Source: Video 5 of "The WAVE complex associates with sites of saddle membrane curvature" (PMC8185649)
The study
The authors use super-resolution microscopy to ask how the WAVE complex, a regulator that promotes actin assembly, is organised at the plasma membrane, and how it relates to its binding partner IRSp53, a protein with an I-BAR domain that senses negative membrane curvature.

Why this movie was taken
It is part of comparing where the two proteins sit in a cell with its actin cytoskeleton intact (no actin inhibitor). It shows a human HL60 cell differentiated into a neutrophil-like state (dHL60), plated on fibronectin and continually exposed to chemoattractant (10 nM fMLP). Left panel: IRSp53-EGFP (cyan). Middle panel: Hem1-mCherry (magenta), a subunit of the WAVE complex. Right panel: the two merged. Imaging is TIRF-SIM, which shows only the part of the cell close to the coverslip, at about twice normal resolution. One frame every 5 s, 25 frames, clock 00:00 to 02:00 (min:s). Scale bar 5 µm.

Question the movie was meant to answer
Where is each protein found in a chemoattractant-stimulated cell over time, and where, if anywhere, do their distributions coincide or differ?

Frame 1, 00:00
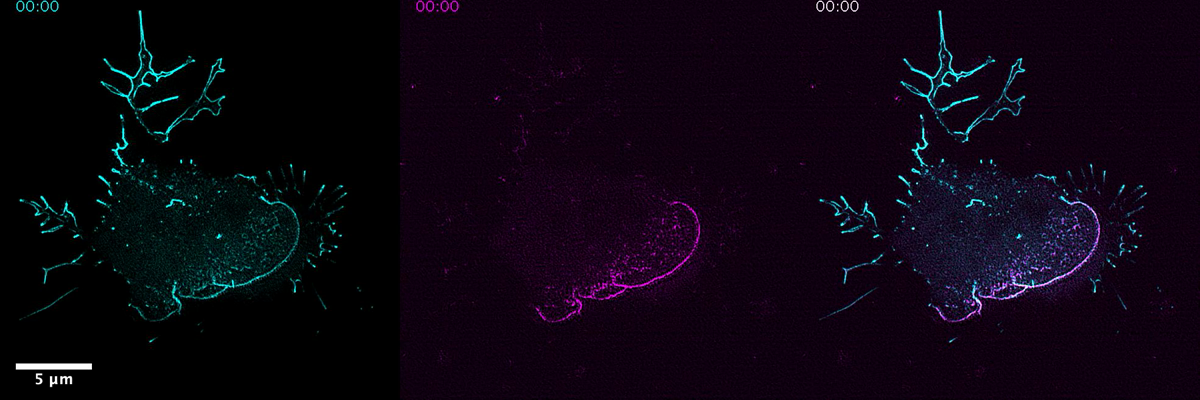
This dHL60 cell is polarised and has built a broad lamellipodium, the thin actin-filled sheet that neutrophils push forward when fMLP drives Rac signalling. In such cells active Rac recruits and switches on the WAVE complex at the plasma membrane; WAVE then stimulates Arp2/3 to nucleate branched actin, which pushes the edge out. IRSp53 binds both Rac and WAVE, and its I-BAR domain prefers membrane that bulges outward from the cytoplasm, as at a protruding rim or inside a thin tube. The movie asks whether the two partners share the same membrane.

At this moment they share the front. Hem1 forms a nearly continuous line along the rounded leading edge and its smaller lobes, with puncta on the ventral membrane just behind, and IRSp53 traces the same rim. Elsewhere they separate: IRSp53 is strong on short spikes around the cell margin, on rod-like processes beyond the front, and on a branched network of thin tubes opposite the lobed front, probably retraction fibres left attached to fibronectin. Hem1 is barely detectable there. So tubular curvature seems enough to hold IRSp53 but not to concentrate WAVE, although one frame cannot show whether these tubes are growing or merely left behind.

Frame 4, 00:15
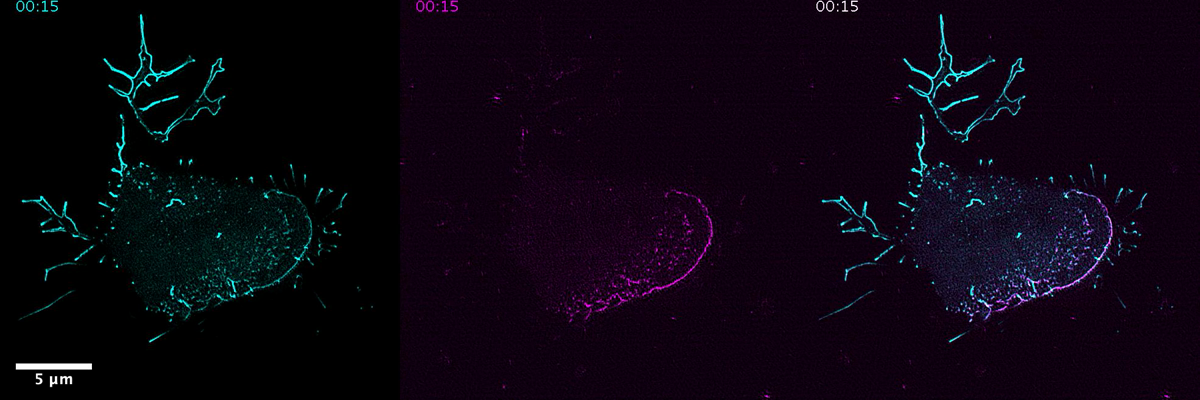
The cell is consolidating its protrusion into one front. The main lamellipodium advances almost 1 µm in 15 s, with Hem1 and IRSp53 still together along its rim, consistent with WAVE-driven actin assembly continuing there. Meanwhile the small side lobe loses its front identity: its Hem1 arc is broken by 00:05, a faint remnant at 00:10, and gone by 00:15. Its IRSp53 rim disappears too, so WAVE has probably been released as the lobe collapsed, although lifting out of the TIRF field could contribute.

Where that lobe withdrew, IRSp53 lights up a straight rod, mostly between 00:05 and 00:10, with little Hem1. This is probably a retraction fibre anchored to fibronectin. The rear supports that reading directly: the rear margin withdraws by 0.7–1 µm while IRSp53-lined tubes of the small rear network stay on the vacated ground, and one brightens between that network and the retreating edge. The large network at the side barely changes, as expected of tubes already left behind.

Along the lower front, the overlapping rims break into short Hem1 segments among ventral puncta, while an IRSp53 rod lengthens across the margin without matching Hem1 enrichment.

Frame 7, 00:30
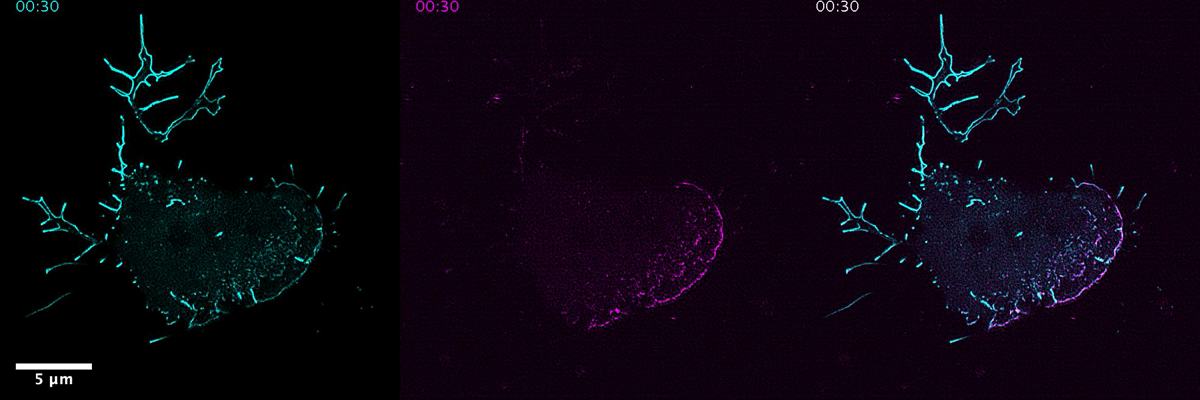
The lamellipodium keeps pushing outward and now runs over thin IRSp53-rich processes that lay in its path. Its tip advances about 0.7 µm and the lower front up to about 1 µm, with Hem1 and IRSp53 still sharing the rim. Spikes ahead of the front shorten or vanish as it reaches them. One rod crossing the rim at 00:15 stays almost fixed relative to the coverslip while the edge passes, so by 00:30 most of it lies behind the rim. It is therefore probably an adherent tube being overrun or absorbed, and IRSp53 outlasts the passage, while Hem1 on it rises only modestly above the surrounding membrane.

At the lower front, another rod lengthens inward from the moving rim, near a gap between Hem1 segments. This may be a membrane fold between neighbouring lobes. Behind the rim, Hem1 puncta gather into a second row that keeps about 1.5 µm back and moves forward with the edge. WAVE is therefore probably being recruited afresh at each new position rather than left behind. The Hem1 rim grows patchier and fainter; bleaching could dim it but would not by itself explain local gaps. The rear margin withdraws by roughly another 0.5 µm, leaving more IRSp53-lined tube exposed, while the large side network hardly changes.

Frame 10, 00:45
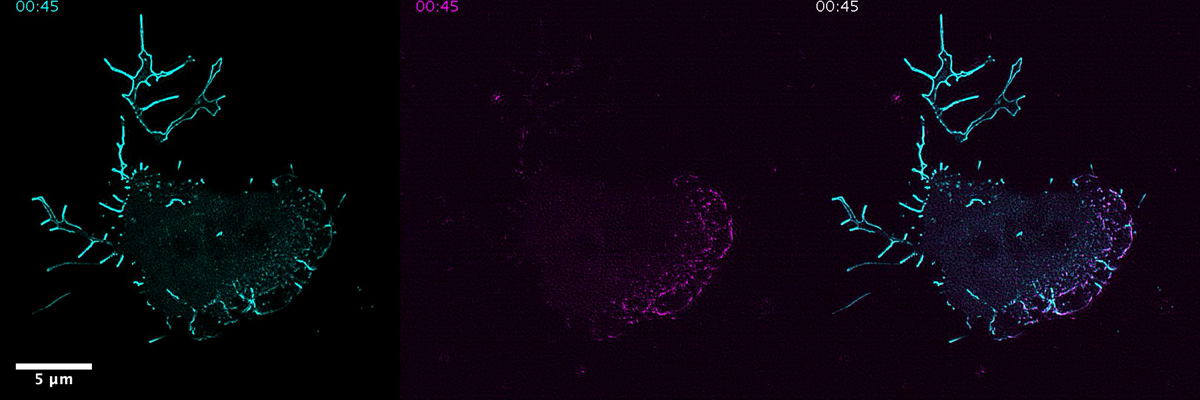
The lamellipodium keeps moving outward but subdivides into small lobes, so its smooth rim turns scalloped. Its tip gains about 0.6 µm, roughly half of that in the first 5 s. Hem1 marks the curved fronts of the lobes in increasingly broken arcs, while the second row of puncta behind the rim becomes a chain of short inner arcs a little over 1 µm back. This row travels forward at about the speed of the edge, near 0.05 µm/s, so it is not WAVE stranded where the rim used to be. It is probably being renewed ahead of itself, like the propagating Hem-1 waves known on the ventral surface of neutrophils (PMC10332813), although a travelling membrane fold could look similar.

IRSp53 still follows parts of the rim but is now most enriched on short rods between lobes. Several stay fixed to the coverslip at their inner ends while the edge advances, and the lower one lengthens outward with it. They are probably adherent tubes or folds that locally hold the membrane back while WAVE-driven actin pushes on either side.

In the small rear network, a distal IRSp53 branch rearranges and shortens around 00:40, probably after partly detaching. With no matching Hem1, this favours retraction fibres over WAVE-driven growth.

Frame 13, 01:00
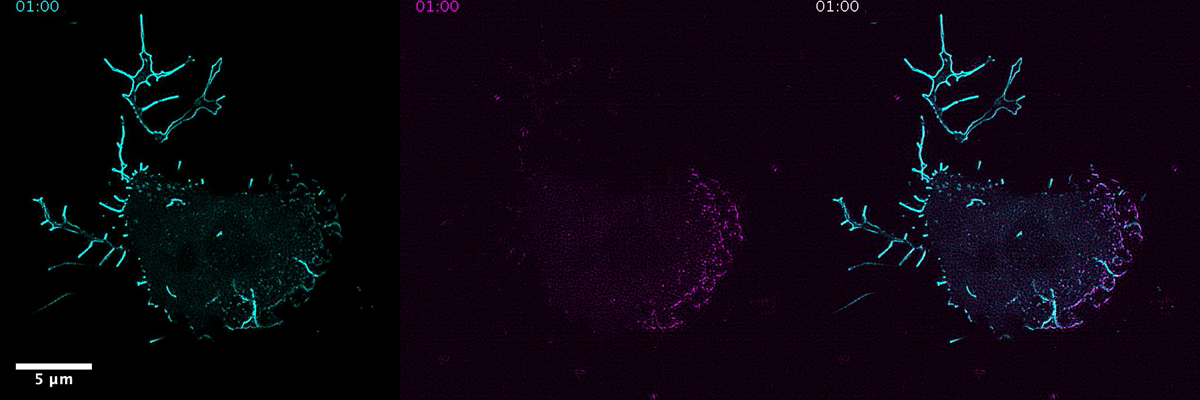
The cell is narrowing its active front from the rearward lower side while still advancing. Its tip gains roughly 0.6 µm, again as small lobes outlined by broken Hem1 arcs. In the lower lobe nearest the rear, Hem1 weakens markedly by 00:50, while an IRSp53 outline lingers to about 00:55 and leaves only a remnant at 01:00. This order suggests that WAVE leaves before IRSp53 as protrusion fails, so IRSp53 alone probably cannot keep WAVE at the edge, although lifting out of the TIRF field could add to the loss. The upper flank behaves differently: its continuous rim breaks into scattered dashes, but these still carry both proteins at 01:00, so WAVE there is fragmented rather than lost.

The lower IRSp53 rod keeps its inner end nearly fixed and lengthens outward by about 0.9 µm, mostly by 00:55, then branches along the rim. At 01:00 Hem1 persists on the side toward the tip, while IRSp53 dominates the other. The rod nearer the tip also lengthens outward, supporting folds or tethered tubes drawn out between advancing lobes. The rear margin creeps inward and leaves more short IRSp53 spikes, while the established outer branches of the side and rear networks barely change.

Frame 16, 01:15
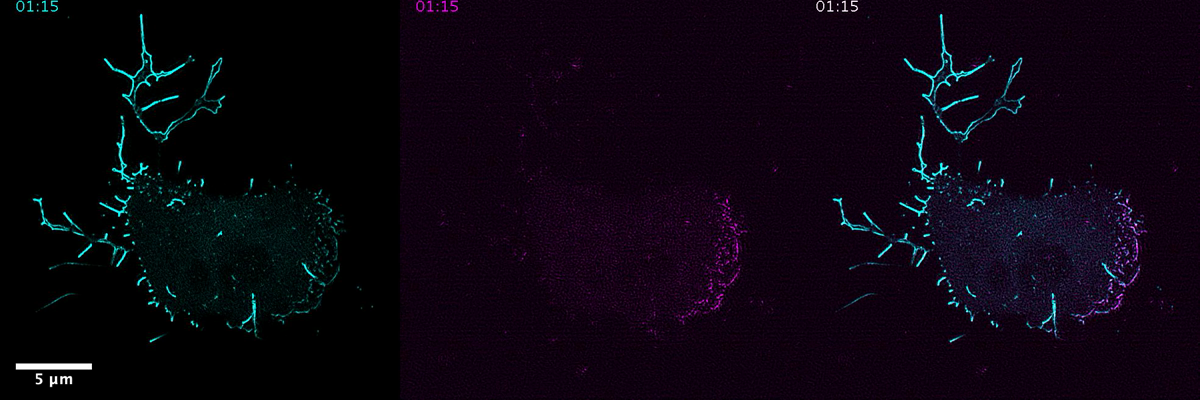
The cell is pruning its front from both flanks and rebuilding the edge in the sector that remains. On the upper flank the Hem1 dashes thin out and are largely gone by 01:15, with IRSp53 dots outlasting them, so the earlier order of WAVE leaving first recurs. On the lower flank, the rim on the tipward side of the lower IRSp53 rod moves outward by 01:05, is a faint arc at 01:10 and is lost by 01:15; there Hem1 and IRSp53 dim together. The rod lengthens about 0.7 µm with this lobe, and stays with its side branch after the rim has gone. It thus probably passes from a fold in the front to a tether.

Near the tip, the scalloped outer lobes push out briefly and then fade, while the row of Hem1 about 1 µm behind them comes forward and forms a longer, smoother arc carrying both proteins. The edge is thus probably replaced from behind by the next band of WAVE rather than by lobes fusing. The extreme tip gains at most 0.3 µm, but the front just below it gains about 1 µm. Hem1 puncta crowd behind the new arc.

In the small rear network, a branch straightens around 01:10, probably as an attachment gives way; the large side network barely changes.

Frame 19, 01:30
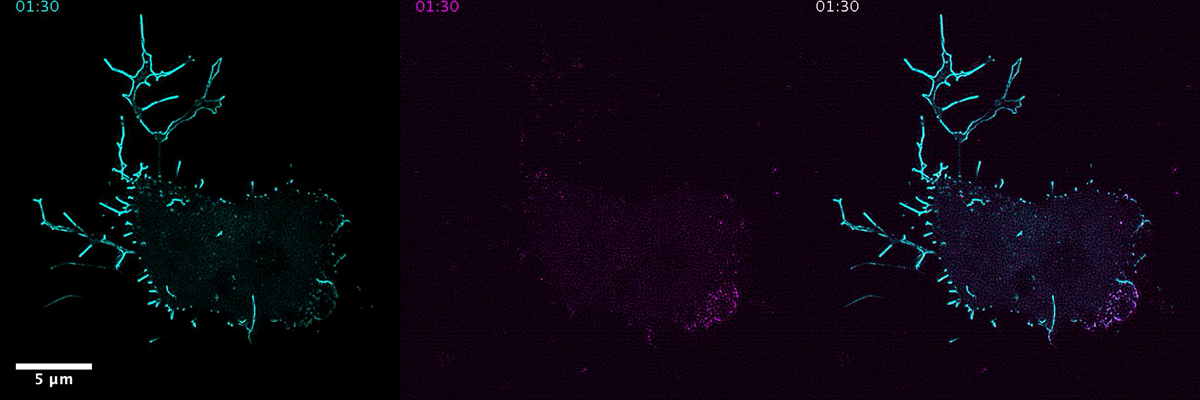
The cell abandons most of its front and keeps WAVE activity in one lower lobe. The long arc described at 01:15 was only transient: it still carries Hem1 at 01:20, breaks up by 01:25, and by 01:30 is nearly empty of it. IRSp53 remains along the failed edge as dots and short forked spikes, and its middle portion now forms an inward notch, so the membrane has probably retracted between adherent points. Again WAVE leaves before IRSp53, and bleaching cannot explain this because Hem1 stays strong next door.

There, the lower lobe advances about 0.9 µm, its Hem1 rim giving way to crowded ventral puncta behind a shared edge. Its Hem1 rises while the tip's falls, but by less than the tip loses, so this is not a simple transfer. Competition between fronts for active Rac or a limited WAVE pool could contribute.

The IRSp53 rod bordering this lobe swings outward with it while its inner end gives way, leaving about half its 01:10 length. It is probably a membrane fold being pulled out or a tube dissolving from within. The lower rod's side branch fragments, and its thin tail, now lying outside the margin, carries clear Hem1 as well as IRSp53. Tubes therefore do not always exclude WAVE. A faint IRSp53 strand now clearly joins the large side network to the cell body, as expected for retraction fibres.

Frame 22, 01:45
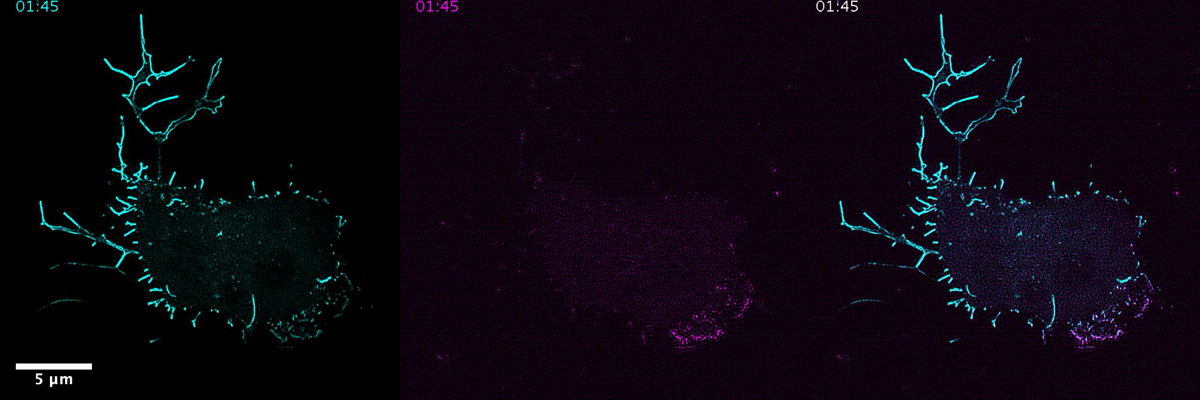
The cell now builds its remaining front as two diverging lobes. From the single lower lobe, one Hem1-rich edge pushes tipward by about 1 µm and the other pushes outward by roughly 1 µm while widening rearward toward the lower rod. Hem1 forms broken arcs at both edges and leaves sparser puncta on the membrane between them, so WAVE activity is probably splitting through local recruitment and release rather than moving as one intact line. IRSp53 joins both lobes as faint rims and short ventral segments, only partly matching Hem1.

The rod bordering the tipward lobe now stays nearly fixed at about 1 µm long and drops behind the edge, so this remaining piece is probably tethered. The thin tail of the lower rod, outside the cell margin, still holds Hem1 well above its surroundings without extending, so WAVE can linger on a tube that is not protruding. The abandoned tip stays poor in Hem1, while its IRSp53 outline breaks into dots and spikes.

In the small rear network, a branch disappears and the distal end straightens by 01:35 without Hem1 enrichment, consistent with retraction fibres releasing tension as they detach.

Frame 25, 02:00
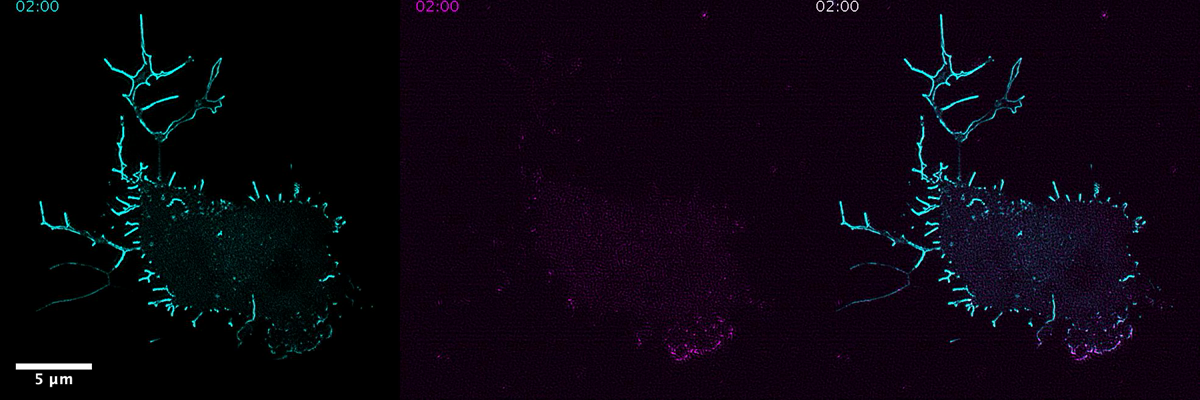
The cell resolves its split front in favour of the outward lobe. The tipward lobe's Hem1 edge is mostly gone by 01:50, while a faint IRSp53 outline persists to 01:55, again with WAVE leaving first. The outward lobe advances about 0.8 µm and rounds up, and Hem1 gathers from scattered ventral puncta into a broken arc along its rim. Competition for active Rac or WAVE could favour one lobe; in HL60 cells split by obstacles, competing fronts seem to be coordinated largely by mechanical feedback (PMC10150694). IRSp53 also outlines the winning rim, more faintly than it did the front at 00:00.

Along the abandoned upper flank, IRSp53 dots become a row of spikes. The longest keeps its tip fixed while its base follows the slightly retreating margin inward, so these are probably retraction fibres drawn out without WAVE. A blurred spike probably swung during the exposure. The thin tail of the lower rod is the exception, with some Hem1 still on it at 02:00.

In the small rear network, a branch shortens abruptly by 01:50, and a faint strand now visibly links to the other tubes, consistent with partial detachment.

Overall, the two proteins coincide at advancing rims, while IRSp53 alone dominates most spikes, tubes and withdrawn edges.

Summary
In this fMLP-stimulated dHL60 cell, WAVE marks the membrane being pushed outward, probably by Rac-driven Arp2/3 actin assembly, while IRSp53 also occupies persistent tubular membrane. At 00:00 both proteins line a broad lamellipodium. By 00:15 a side lobe has collapsed and the main front is advancing. By 00:30 the front overruns IRSp53-rich processes and a second row of Hem1 follows about 1.5 µm behind it, moving at about the speed of the edge. By 01:00 the front has split into small lobes with broken Hem1 arcs and IRSp53 rods between some of them. The flanks fail by 01:15, when the second row replaces the fading lobes at the tip. By 01:30 most of the front has lost Hem1, leaving WAVE in one lower lobe. That lobe splits by 01:45, and its outward branch prevails at 02:00. Meanwhile the rear margin withdraws roughly 1.5–3 µm, fastest in the first 30 s, and IRSp53-lined tubes remain on the vacated ground. This supports the view that they are retraction fibres, not WAVE-driven protrusions.

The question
The movie answers this partly: clearly for broad location, less so for fine overlap. Hem1 is found at advancing rims and as ventral puncta behind them. IRSp53 shares those rims, most clearly from 00:00 to 00:30, and more weakly in the last lobe at 02:00. They differ on outer spikes and branched tubes, where IRSp53 is strong and Hem1 barely detectable, and on withdrawn edges at 01:30 and 02:00, where IRSp53 remains after Hem1 is lost. The separation is not absolute: rods inside the active front carry modest Hem1, and the thin tail of one rod outside the margin holds clear Hem1 from about 01:25. In a companion movie, cells lacking the WAVE complex still have many IRSp53-lined spikes, so IRSp53 can occupy them without WAVE. Overlap at a rim does not prove binding or show which protein recruits the other, and this is one cell, with bleaching and TIRF depth limiting late comparisons.

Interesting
1. *Hem1 leaves several failing edges before IRSp53* (00:50, upper flank by 01:15, 01:25–01:30, 01:50). In one lower lobe (01:05–01:15) they fade together. WAVE loss may help end protrusion, with IRSp53 held by the remaining curvature or lipids. I am fairly confident of the order where it occurs, less of the cause. Test: track both proteins with edge velocity and a membrane marker across many cells, then inhibit Rac acutely.

2. *The front is renewed from behind, then narrows to one lobe and picks between two* (00:30–02:00). The second Hem1 row could be a propagating WAVE band, as known in neutrophils (PMC10332813); lobes may then compete for active Rac or WAVE, or be limited by membrane tension. The movements are clear; the mechanism is a guess. Test: image a Rac activity sensor and actin with Hem1, activate Rac locally with light, and alter tension.

3. *IRSp53 rods between lobes lengthen as the front advances* (00:45–01:15). They may be tethers or folds that divide the front. I have moderate confidence in the link, low in causation. Test: resolve them by correlative electron microscopy, label adhesions and actin, vary fibronectin density, and remove IRSp53.

